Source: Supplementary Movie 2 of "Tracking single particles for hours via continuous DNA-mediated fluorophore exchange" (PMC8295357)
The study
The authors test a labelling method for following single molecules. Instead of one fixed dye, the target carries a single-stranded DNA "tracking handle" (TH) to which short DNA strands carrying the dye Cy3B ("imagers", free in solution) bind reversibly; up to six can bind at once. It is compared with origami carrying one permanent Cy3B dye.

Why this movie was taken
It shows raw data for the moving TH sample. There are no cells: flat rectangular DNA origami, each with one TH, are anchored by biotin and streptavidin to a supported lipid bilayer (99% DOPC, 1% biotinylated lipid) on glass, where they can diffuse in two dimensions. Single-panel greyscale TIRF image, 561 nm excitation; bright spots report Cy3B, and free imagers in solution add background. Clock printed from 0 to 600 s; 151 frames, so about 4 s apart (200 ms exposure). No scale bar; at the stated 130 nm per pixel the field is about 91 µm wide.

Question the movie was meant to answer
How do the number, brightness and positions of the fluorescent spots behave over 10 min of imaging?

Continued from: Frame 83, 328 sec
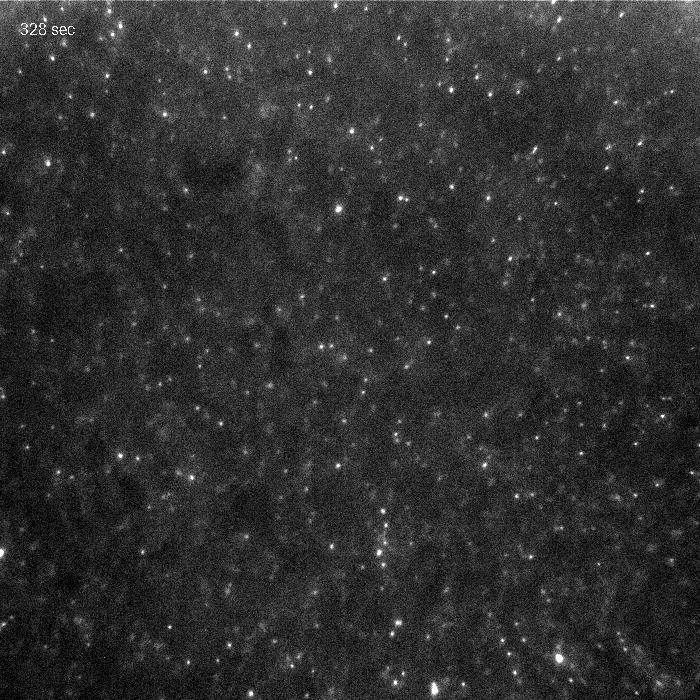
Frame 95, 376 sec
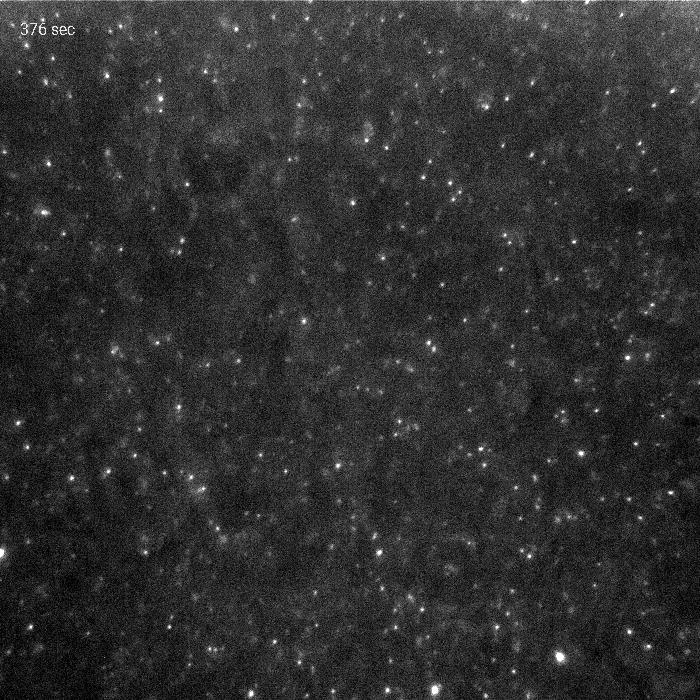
The handles are still being reloaded more than six minutes in, though less completely than before. The left origami of the lower-middle pinned pair recovers again: modest at 328 s, it is bright through most of 340 to 368 s, then falls to about a third by 376 s. Its partner stays bright, so the abrupt loss is local, probably several imagers leaving or bleaching before replacements bind, although blinking remains possible. The pinned spot below the centre also runs weaker than in earlier minutes while the one right of centre is strong.

A mobile origami just left of centre seems to regain brightness as it travels. Linked tentatively, it moves about 5 µm toward the upper edge, turns back after 368 s, and is brighter at 376 s than at 328 s. That fits fresh imagers binding a moving raft, though an identity swap is possible. The bright origami above it remains visible while shifting only about 2 µm, but ends dimmer.

The sparseness at 328 s persists: bright spots remain about a tenth to a fifth fewer than in the first five minutes. Spots keep their sharpness, so defocus is unlikely. Slow loss of usable handles or binding sites, fewer working imagers, or slightly weaker excitation would each fit.

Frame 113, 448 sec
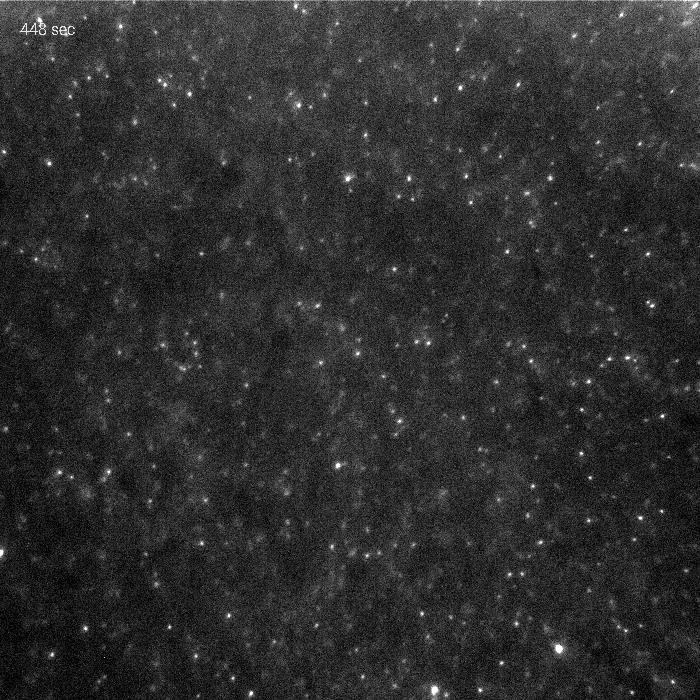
The handles are still exchanging imagers after more than seven minutes. In the lower-middle pinned pair, the left origami, low at 376 s, is bright again by 384–388 s, another return that fits fresh imagers binding. It then nearly fades at 440 s and is only partly back at 448 s. Its partner halves at 408 s, recovers to 428 s, and is weak by 444–448 s, so both handles are poorly loaded at the end. A pinned origami farther right stays bright to 416 s and then weakens. The one below the centre dips near 400 s but is bright from 412 s, so these losses are local.

Above the centre, a bright origami linked tentatively over 12 s gaps ends about 3 µm from its 376 s position. It brightens strongly by 412 s, dims at 436 s and recovers at 448 s, fitting changing occupancy on a diffusing raft, although overlap with a neighbour is possible.

The large creeping cluster moves another micrometre or so while its pinned neighbour holds still, supporting slow movement under many anchors. Bright spots hold at the lower level reached by 376 s, roughly a fifth below the early minutes, without further sharp loss.

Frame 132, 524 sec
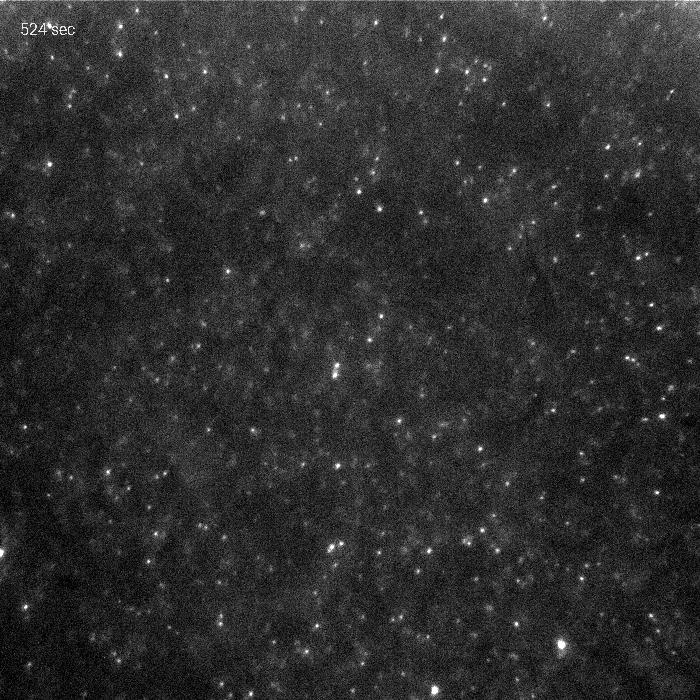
The handles keep reloading nearly nine minutes in. In the lower-middle pinned pair, the right origami, weak at 448 s, is bright from 460 to 488 s and then alternates, low at 492–496 s, bright at 508 s, low at 512 s, bright at 516–520 s and lower again at 524 s. The left is weak at 460 s and mostly bright from 464 s onward, but its spot is often elongated from 488 s. A second origami has probably been overlapping it, so the right-hand recovery is the cleaner evidence for fresh imagers binding, with blinking still possible.

The pinned spot just right of centre shows the deepest loss so far: it weakens from 468 s, almost disappears at 496 s and is nearly dark for most of 508 to 524 s, with only partial returns between. Its handle has probably emptied, or holds bleached imagers. The one below the centre remains visible throughout.

The bright origami above the centre can no longer be told from its neighbours across these gaps, so I stop its track. A close pair near the centre, together from about 512 to 524 s, probably reflects two rafts meeting by diffusion. Bright spots remain roughly a fifth fewer than in the early minutes.

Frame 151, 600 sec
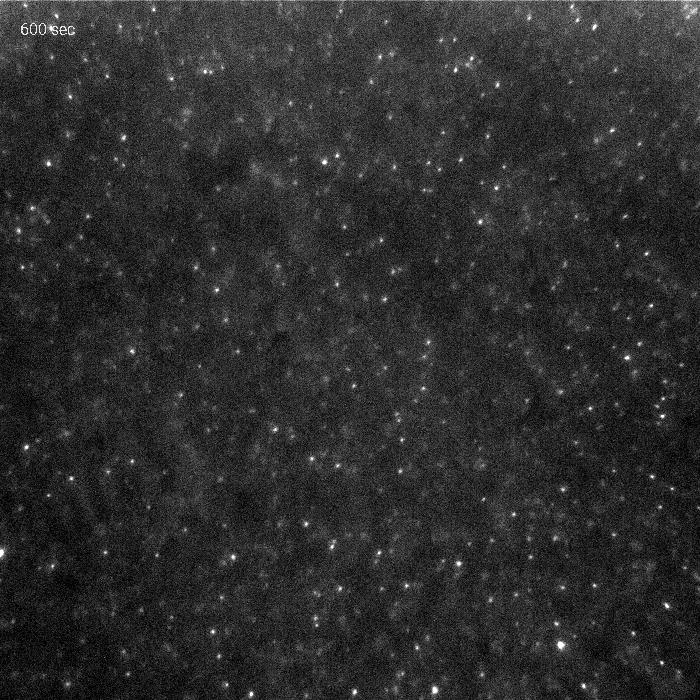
The handles are still being loaded at 10 min, but the balance has slipped slightly: total visible spots are down by roughly a fifth from the start and the brightest ones by about a third, while the spots stay equally sharp. In the lower-middle pinned pair, the right origami almost disappears at 540–544 s and is fully bright by 556 s, a clear empty-and-reload sequence, then is moderate at 600 s. The left stays visible but elongated, so overlap with a second raft still complicates it. The pinned spot just right of centre, nearly dark at 524 s, is back from 536 s, drops out again at 580 s and returns by 588–592 s. The one below the centre persists but is dimmer.

By 528 s only one of the close central pair is visible, so the rafts separated or one lost its imagers. The creeping cluster barely moves, so its motion is intermittent.

The repeated recoveries at pinned sites are the best evidence for exchange, though blinking is not excluded by this movie alone. Sustained numbers are weaker evidence, because unbleached origami can diffuse in from outside the field. The small overall loss could come from damaged binding sites, which light-driven damage is known to cause in DNA-PAINT (PMC7820506), from fewer working imagers or from weaker excitation. The ringed dark patch in the upper left has stayed put throughout, most simply an optical feature.

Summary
Each DNA origami raft is tethered by biotin–streptavidin to a fluid DOPC bilayer and diffuses with its lipid anchors. Its tracking handle reversibly binds Cy3B imagers, so bleached dyes can be exchanged for fresh ones. About 350 spots are visible at 0 s. Mobile rafts move a little under 1 µm per 4 s, without common drift, which corresponds to a diffusion coefficient near 0.04 µm² per second. This is less than the spacing between spots, so tracks break mainly when handles fade from view. Two bright rafts could be followed from 164 to 196 s. About 60 sites are pinned, most of them throughout the movie.

Pinned handles fade and recover independently. The site right of centre recovers at 48, 68 and 100 s, nearly empties around 496–524 s and returns by 536 s. The lower-middle pair recovers repeatedly, including after 124, 228, 376 and 544 s. The field is still well populated at 600 s, so loss is largely, but not fully, balanced by imager binding and by rafts arriving from outside.

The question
Spot number falls modestly over 10 min, by about a fifth overall and about a third among the brightest spots. The total is nearly flat to about 280 s, drops between 300 and 400 s, and then levels off. Spots keep their sharpness, so defocus is unlikely; fainter excitation could contribute. Individual brightness rises and falls rather than only dropping: nearly all of the brighter pinned sites (52 of 58) show a deep dip followed by recovery. The brightest spots saturate the display, so "staying bright" hides smaller changes.

The study's companion movie of fixed-dye origami loses more than nine tenths of its spots within 2 min, and few of its stationary sites recover after a dip. That makes blinking an unlikely general explanation here, although frame spacing differs and the light dose may too. Inflow of fresh rafts helps both samples maintain numbers. Related work describes imager exchange on a time scale similar to bleaching (PMC10356854).

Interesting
First, mobility is graded: rafts range from diffusing to pinned, and a large cluster creeps roughly 2 µm in 10 min beside a stationary spot. Differing numbers of lipid anchors or defects could explain this. I am fairly sure of the range, less of the causes. Origami with defined biotin numbers, imaged faster, would test it.

Second, a pinned handle's brightness is mostly forgotten within about 10 s, the likely pace of imager turnover, yet some stay faint for tens of seconds before recovering. Slow rebinding or bleached imagers blocking sites could explain the long gaps. Varying imager concentration and laser power would separate these.

Third, the slow loss of bright spots suggests that exchange does not protect handles completely. Light-driven damage to docking sites, known in DNA-PAINT (PMC7820506), imager depletion and weaker excitation are candidates; confidence in any one is low. Replenishing imagers, or moving to an unexposed area, would distinguish them. The dark upper-left patch is ringed and fixed, so it is probably optical.

